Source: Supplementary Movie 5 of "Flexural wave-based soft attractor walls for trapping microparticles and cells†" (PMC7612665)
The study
The authors bond a soft PDMS microchannel and a piezoelectric transducer to a 1 mm thick glass microscope slide, drive the slide at its resonance frequencies (below 200 kHz), and study how the sound field moves microparticles and motile cells in the channel.

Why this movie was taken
It is part of the tests on living swimmers, the unicellular green alga Chlamydomonas reinhardtii (strain CC-125, wild type), which is about 10 µm in size and swims by itself. Here the ultrasound (164 kHz) is not continuous but switched on and off by amplitude modulation. The title card gives a pulse frequency of 1 Hz; the text gives a 2 s period. The drive voltage is not stated. After the title card there is one microscope view, unstained as far as stated, of a rectangular channel about 200 µm wide by the scale bar, running top to bottom between its two side walls. The drawing and red line at the left are added graphics, not specimen; they probably represent the ultrasound source and its state (unsure). Labelled "Real time"; no clock. Scale bar 50 µm.

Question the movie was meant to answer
How, if at all, do the position and movement of the algae change as the ultrasound is switched on and off?

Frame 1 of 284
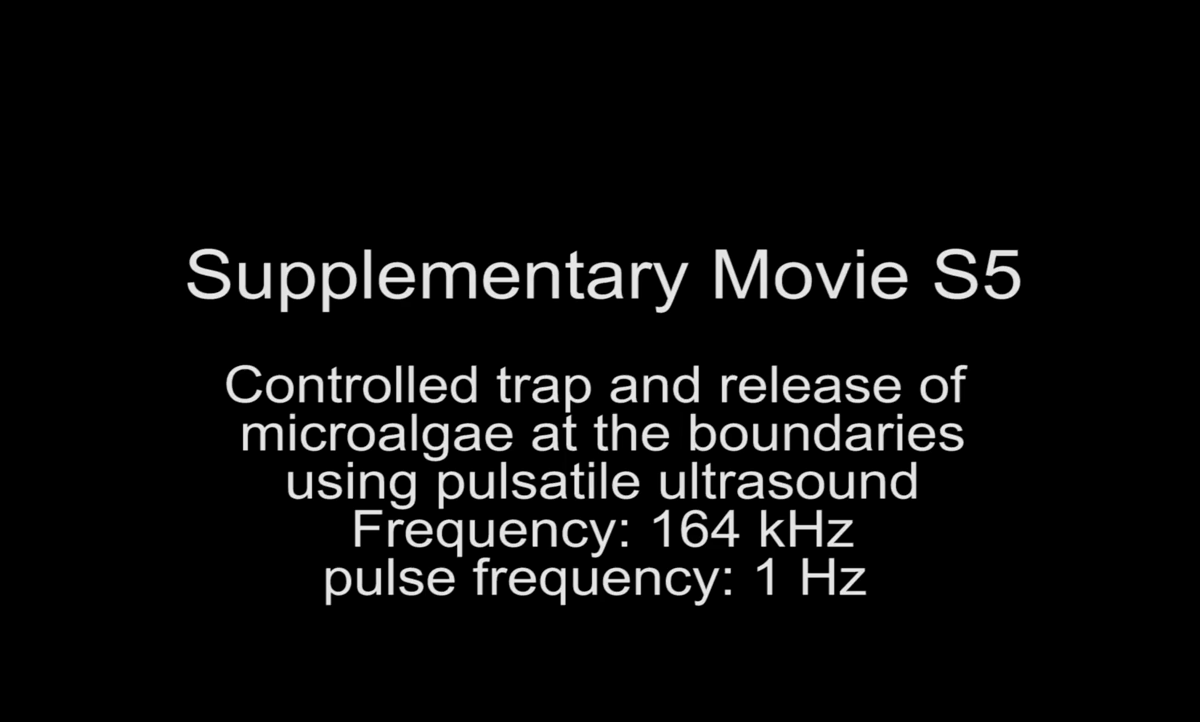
The system is a population of *Chlamydomonas reinhardtii*, single green algae about 10 µm across, confined in a water-filled channel about 200 µm wide. In other work, each wild-type cell pulls itself forward with two anterior flagella, whose dynein motors drive a breaststroke at roughly 50 beats per second. The cell rolls as it goes, covers around 100 µm per second, and turns away when its flagella touch a wall. At that speed a freely swimming cell could cross much of this channel in a second or two, so undisturbed cells should be spread out and moving in many directions.

The experiment sets this thrust, only about ten piconewtons by a drag estimate, against acoustic forces. Because the cell body differs from water in density and compressibility, the field can push it passively, without the cell sensing anything; streaming could also carry it. Pulsing asks whether cells held by the sound swim off again when it stops, which would show that their flagella still work.

No cells are visible yet, so their starting state is unknown. The title card announces trapping and release at the boundaries, presumably the side walls, but that is the authors' claim, still to be tested against the frames.

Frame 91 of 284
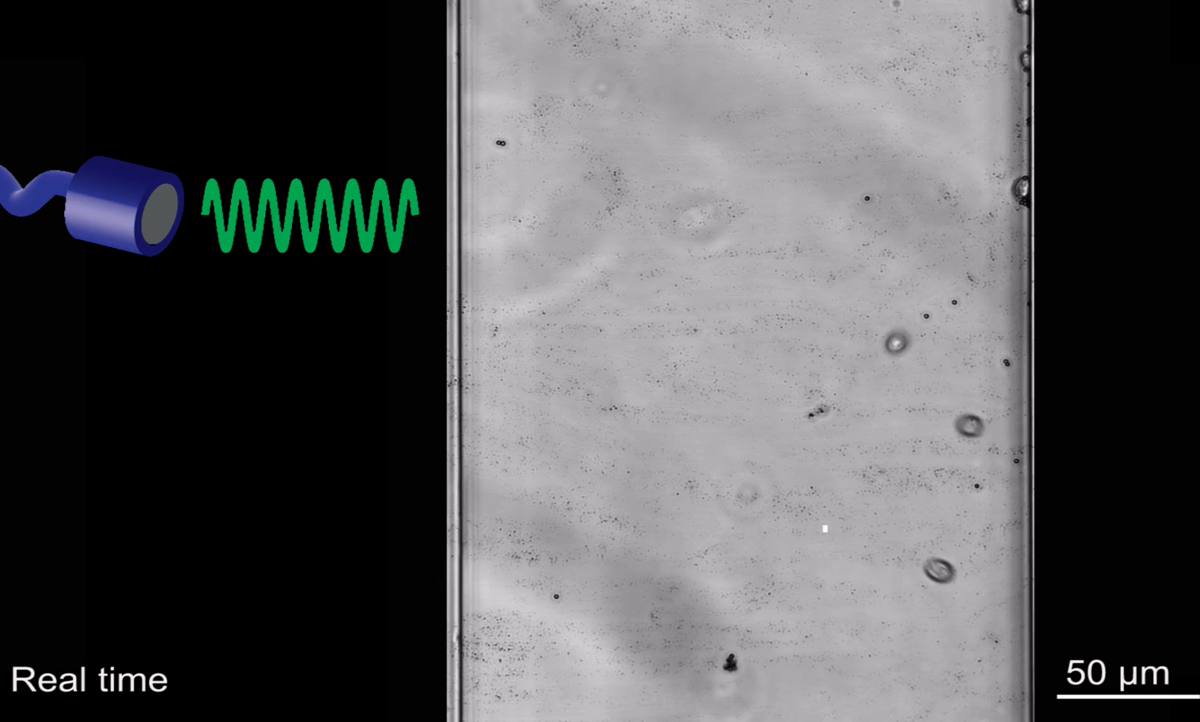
The algae now come into view, unevenly spread across the channel. Three sharply focused, round to oval bodies about 10 µm across, the right size for *Chlamydomonas*, lie roughly 20 to 50 µm from the side wall farther from the drawn source. About three rounded bodies also sit against that wall, while the opposite wall has no clear cell. They could be cells already held there, but equally stuck cells or debris, as could the fainter rings in mid-channel.

A wave is drawn at the source, so the sound may be on, but the drawing is only an added graphic and nothing in this frame confirms the drive. The bias would fit acoustic force or streaming carrying cells toward one boundary, with the free cells either on their way or not yet captured. This single view of the channel shows no motion, however, and the same pattern could come from cells just leaving the wall, from phototaxis, or from swimmers lingering at walls, as they do without sound in other work. Flagella are not resolved, so whether they are beating is unknown. Trapping remains untested until the same cells are followed through an on-off switch.

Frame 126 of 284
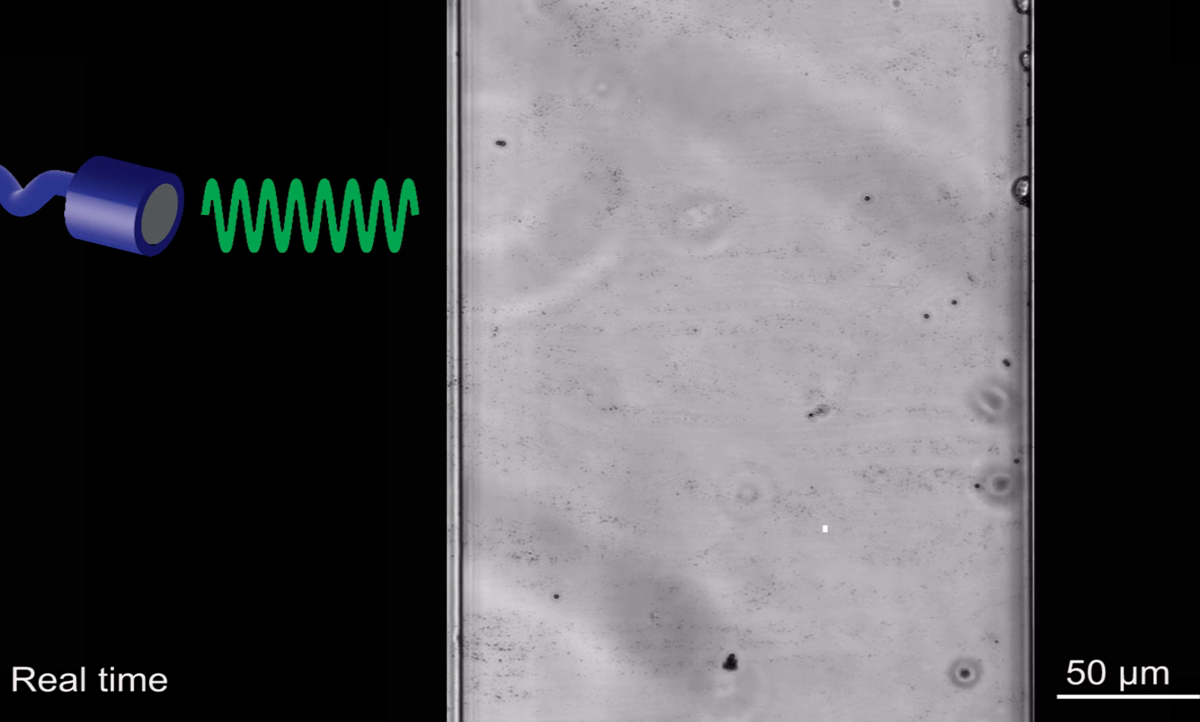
The ultrasound probably starts only about five frames into this interval, although the wave is drawn throughout: stuck debris, sharp until then, suddenly begins to blur, as if heating or bending of the device shifts the focus. Before that the algae go separate ways. The upper and middle cells swim toward the wall farther from the drawn source, while the lower drifts inward to about 35 µm. It then turns and reaches the wall in four frames, roughly 200 µm per second at 30 frames per second, the top of the published swimming range of 80-200 (quoted in PMC7006616). That sharp turn suits acoustic force or streaming; the other two needed no push to approach.

The three cells are gathered loosely rather than held fixed. One strays to about 28 µm and comes back, and overlapping blurs identities. Near the end one cell runs down-channel and outward to about 23 µm while two stay close; it sets off a few frames before the debris begins to sharpen, so probably with the sound still on. Such independent paths suggest beating flagella, though streaming could also carry cells. Because the debris blurs too, the cells' changing focus is only partly evidence of tilting or depth change.

The wall-attached bodies and mid-channel rings never move, so they are probably stuck cells or debris, not evidence of trapping.

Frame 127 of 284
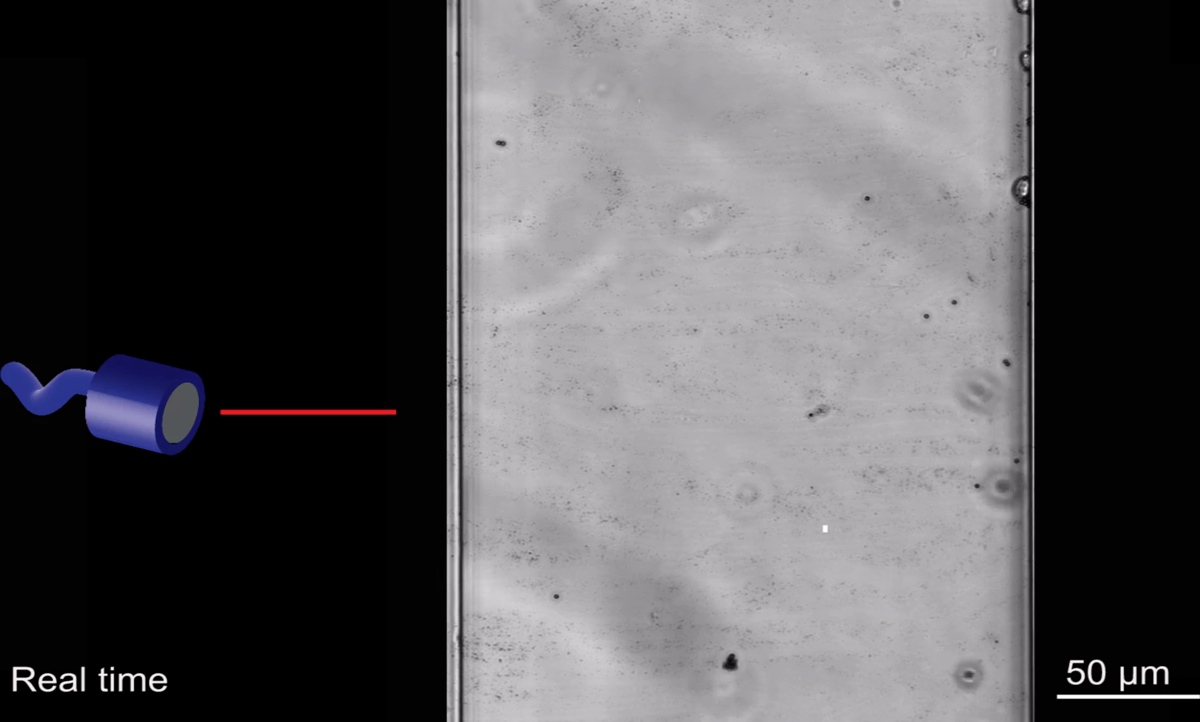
The drawn wave gives way to a flat red line, so the ultrasound has probably just been switched off, but the three algae show no shared response within this single frame. The upper cell shifts about 5 µm up the channel and away from the nearby wall, while the middle and lower cells each move only about 1-2 µm, slightly toward it. If playback is near 30 frames per second, the upper cell's step is about 150 µm per second, a brisk but plausible swimming speed.

At this scale water damps motion almost at once: a cell stops coasting within microseconds of losing an acoustic push, and streaming should die within tens of milliseconds. Sustained travel from here would therefore point to beating flagella. The upper cell could be the first to leave, but it may already have been turning outward, and the graphic may not match the drive exactly. Release is not yet shown.

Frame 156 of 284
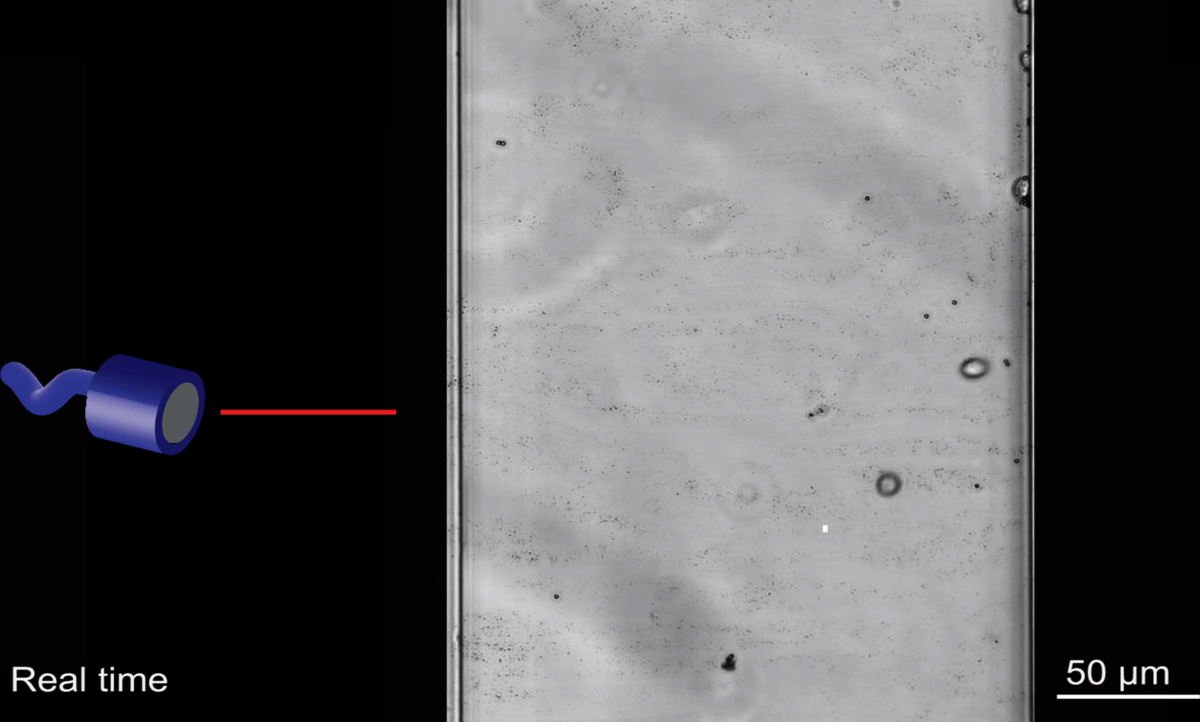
With the drawn wave flat throughout, the algae now travel in separate, changing directions, the pattern expected of beating flagella once the push stops. The upper cell runs about 27 µm up-channel and away from the nearby wall in five frames (roughly 160 µm per second at 30 frames per second). It then slows, turns and heads down-channel past its neighbour, ending nearly 50 µm from the wall. The middle cell first stays by the wall, moves up-channel and inward to about 26 µm, then veers partly back. The lower cell leaves the view down-channel, toward the wall.

Because coasting and streaming should die almost at once, turns lasting about a second support self-propulsion after sound exposure. The upper cell looks round and barely moves at the end, so it may be swimming along the viewing axis.

This fits release, but weakly: only two cells moved clearly inward, and one also strayed during sound. Recapture when the wave returns is the stronger test.

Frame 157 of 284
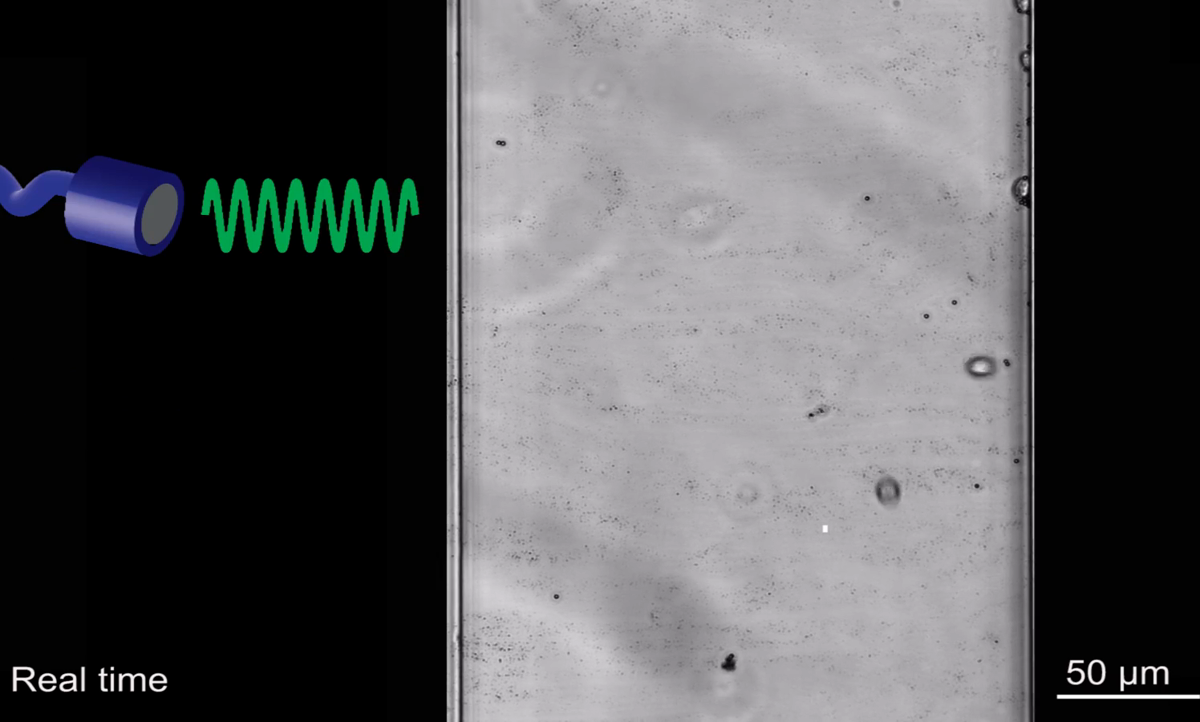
The drawn wave returns, so the ultrasound has probably just come back on, but the two algae in view do not yet respond together. The cell nearer the wall moves about 2.5 µm toward it, to roughly 16 µm away. The other, nearly 50 µm out, moves a similar distance down-channel with no clear approach. If playback is near 30 frames per second, both travel at about 75 µm per second, within ordinary swimming speed, so neither step requires an acoustic push.

The outer cell also changes from round to oval along the channel as it starts moving. It has probably tilted from the viewing axis toward the image plane, whether by its own steering or by an acoustic or flow torque.

The flat-line phase lasted 30 frames, about 1 s at that rate, which fits half of the stated 2 s period. Recapture remains untested: the outer cell is the useful one to follow, since it has farthest to return.

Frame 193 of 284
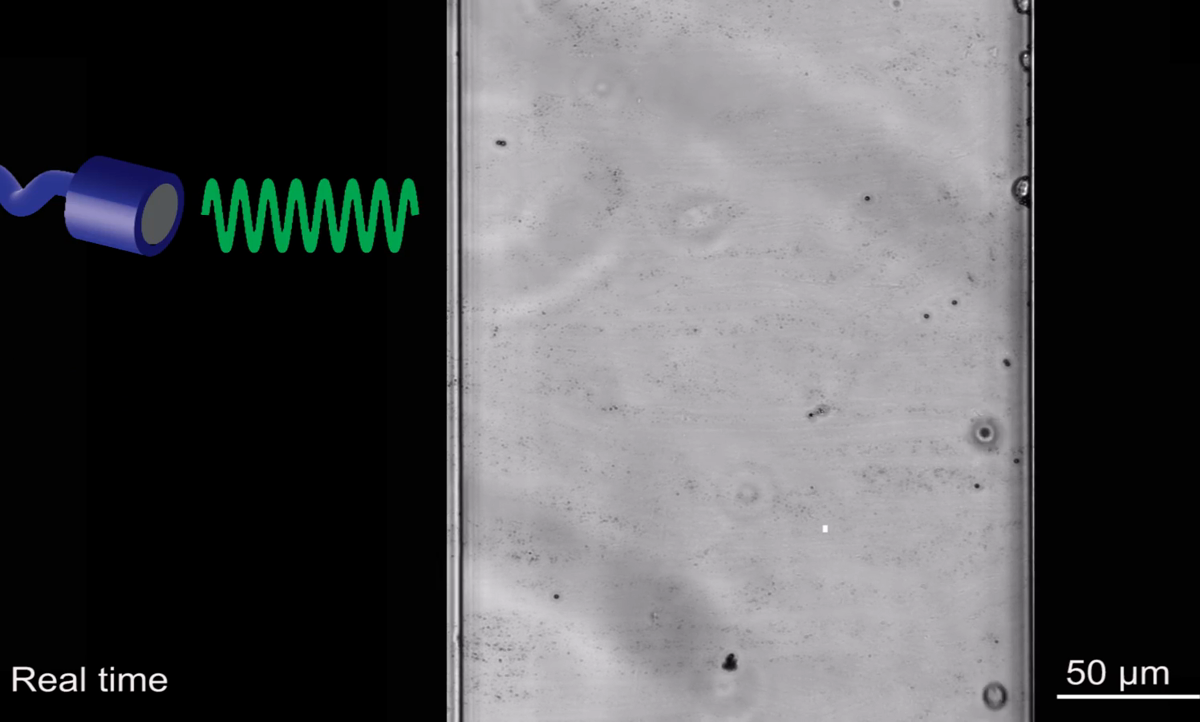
The sound recaptures both algae at the same wall, and its onset is now visible: stuck debris blurs again one frame after the wave's return. The outer cell, nearly 50 µm away, covers about 33 µm toward the wall in the next five frames and lies about 9 µm from it soon after; its neighbour reaches a similar distance. The outer cell peaks near 280 µm per second at 30 frames per second, faster than any cell in the preceding flat-line phase and above the usual swimming range, so an acoustic or streaming push probably adds to swimming.

The hold is leaky. The outer cell runs down along the wall, swings about 40 µm inward at roughly 200 µm per second, and returns to about 13 µm. A third cell, perhaps the one that left earlier, enters down-channel beside the wall, makes a similar loop to about 41 µm, comes back to the wall and leaves view. Both are most blurred on the way out and sharper on the way back, so a streaming roll may carry cells outward at one depth and back at another; vigorous swimming is the alternative. The neighbour stays within about 16 µm.

The debris begins to sharpen about seven frames before the end, so the sound probably stops there, near 1 s after it began, although the wave is still drawn. The neighbour at once starts to drift out, from about 9 to 16 µm, and refocuses.

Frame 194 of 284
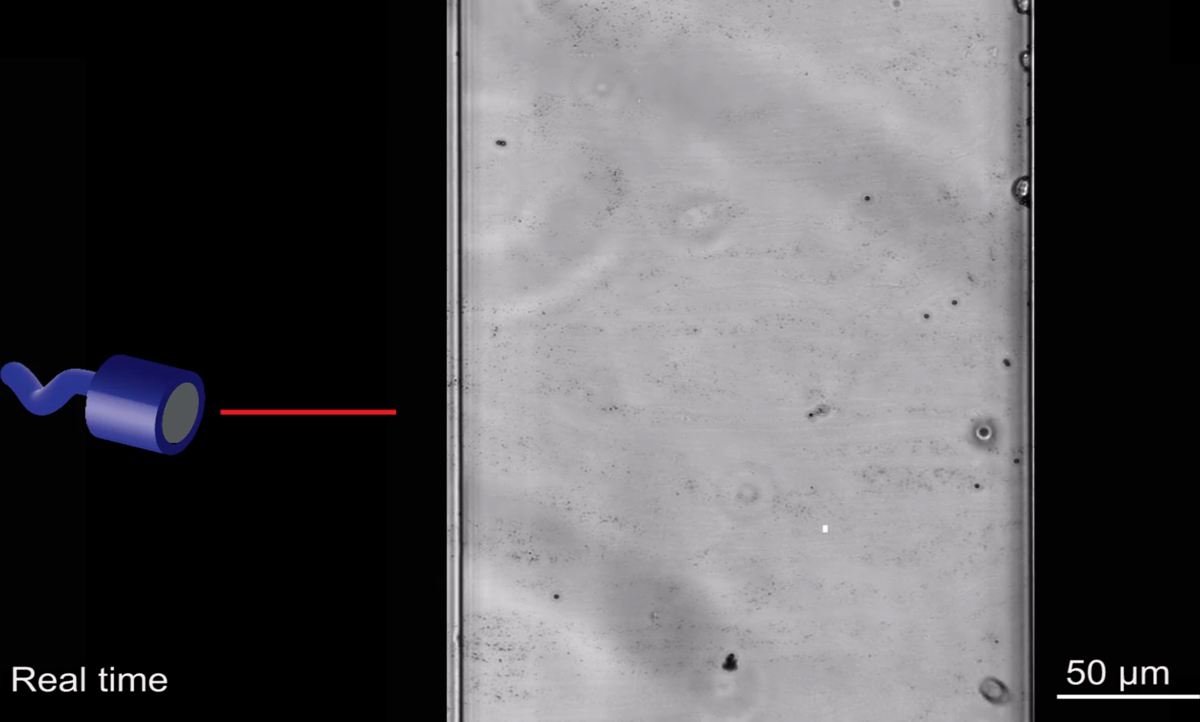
The flat line returns, but the algae have probably already been free for about seven frames, because the stuck debris began to sharpen that long ago. The upper cell fits this: it has drifted from about 9 to 17 µm from the wall since then and is coming into focus, so its release began while the wave was still drawn. The lower cell, about 13 µm away, was still finishing its return to the wall when the sound stopped, and completed the last part at ordinary swimming speed.

Within this one frame neither cell leaves. The upper hardly moves and still looks round, so it may be pointing along the viewing axis. The lower advances about 2 µm up-channel, roughly 50 µm per second at 30 frames per second, and becomes more oval, its long axis now oblique to the wall. It is probably tilting as it steers, since any acoustic or flow torque should have ended with the sound.

The graphic is therefore only an approximate record of the drive. By the debris, the two switch-offs so far are about 60 frames apart, or 2.0 s, matching the stated 2 s period.

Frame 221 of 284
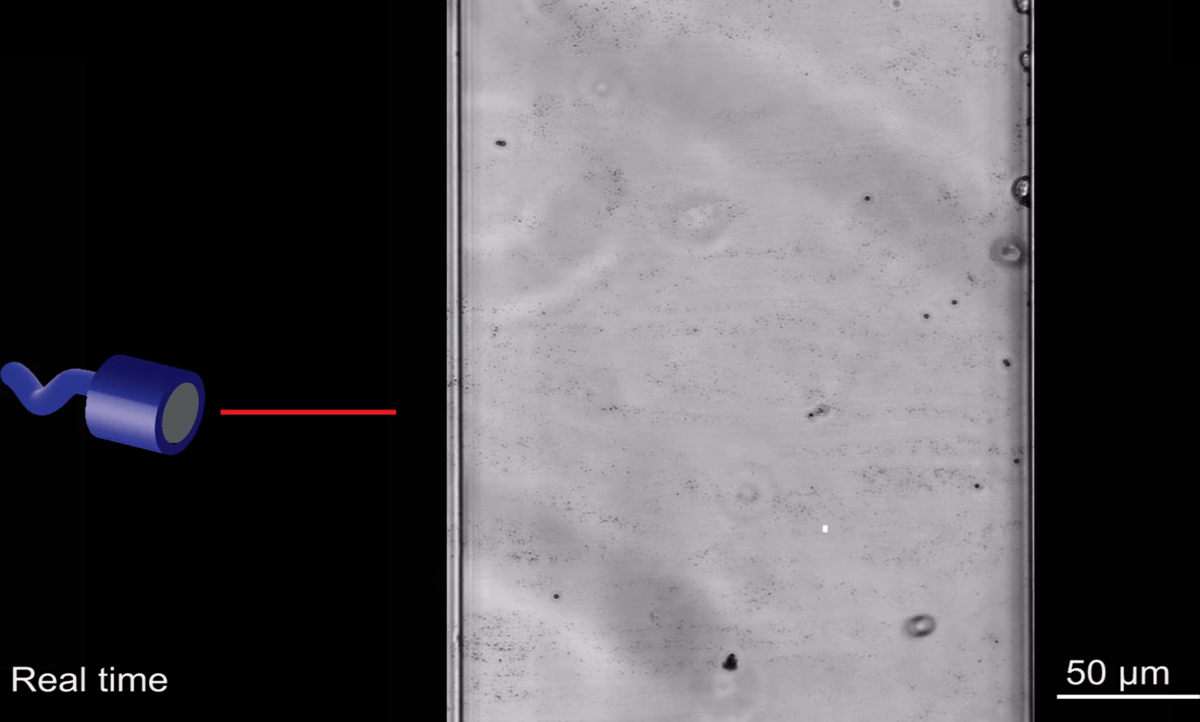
Both algae leave the wall under their own power, the clearest release so far, since both started within about 17 µm of it and the sound had probably been off for several frames. The upper cell hardly moves at first, then changes from round to oval and swims mostly up-channel, drifting out to about 29 µm. The lower cell leaves at once on an inward diagonal, roughly 110-120 µm per second at 30 frames per second. It doubles back to about 19 µm, then heads down-channel and inward to about 47 µm.

Such different paths argue against a shared flow and, with repeated reversals long after any push should have ended, point to working flagella and steering.

In the last four frames both cells turn toward the wall. The upper one darts from about 29 to 9 µm, reaching roughly 260 µm per second, while the lower stops its inward run, turns and comes back to about 39 µm. The line is still flat, but the stuck debris begins to blur at just this moment, so the ultrasound has probably restarted a few frames before the graphic shows it. The upper cell's dash is then a recapture rather than ordinary swimming, and is faster than anything either cell did earlier in this phase. The debris signal last switched on 60 frames ago, again 2.0 s.

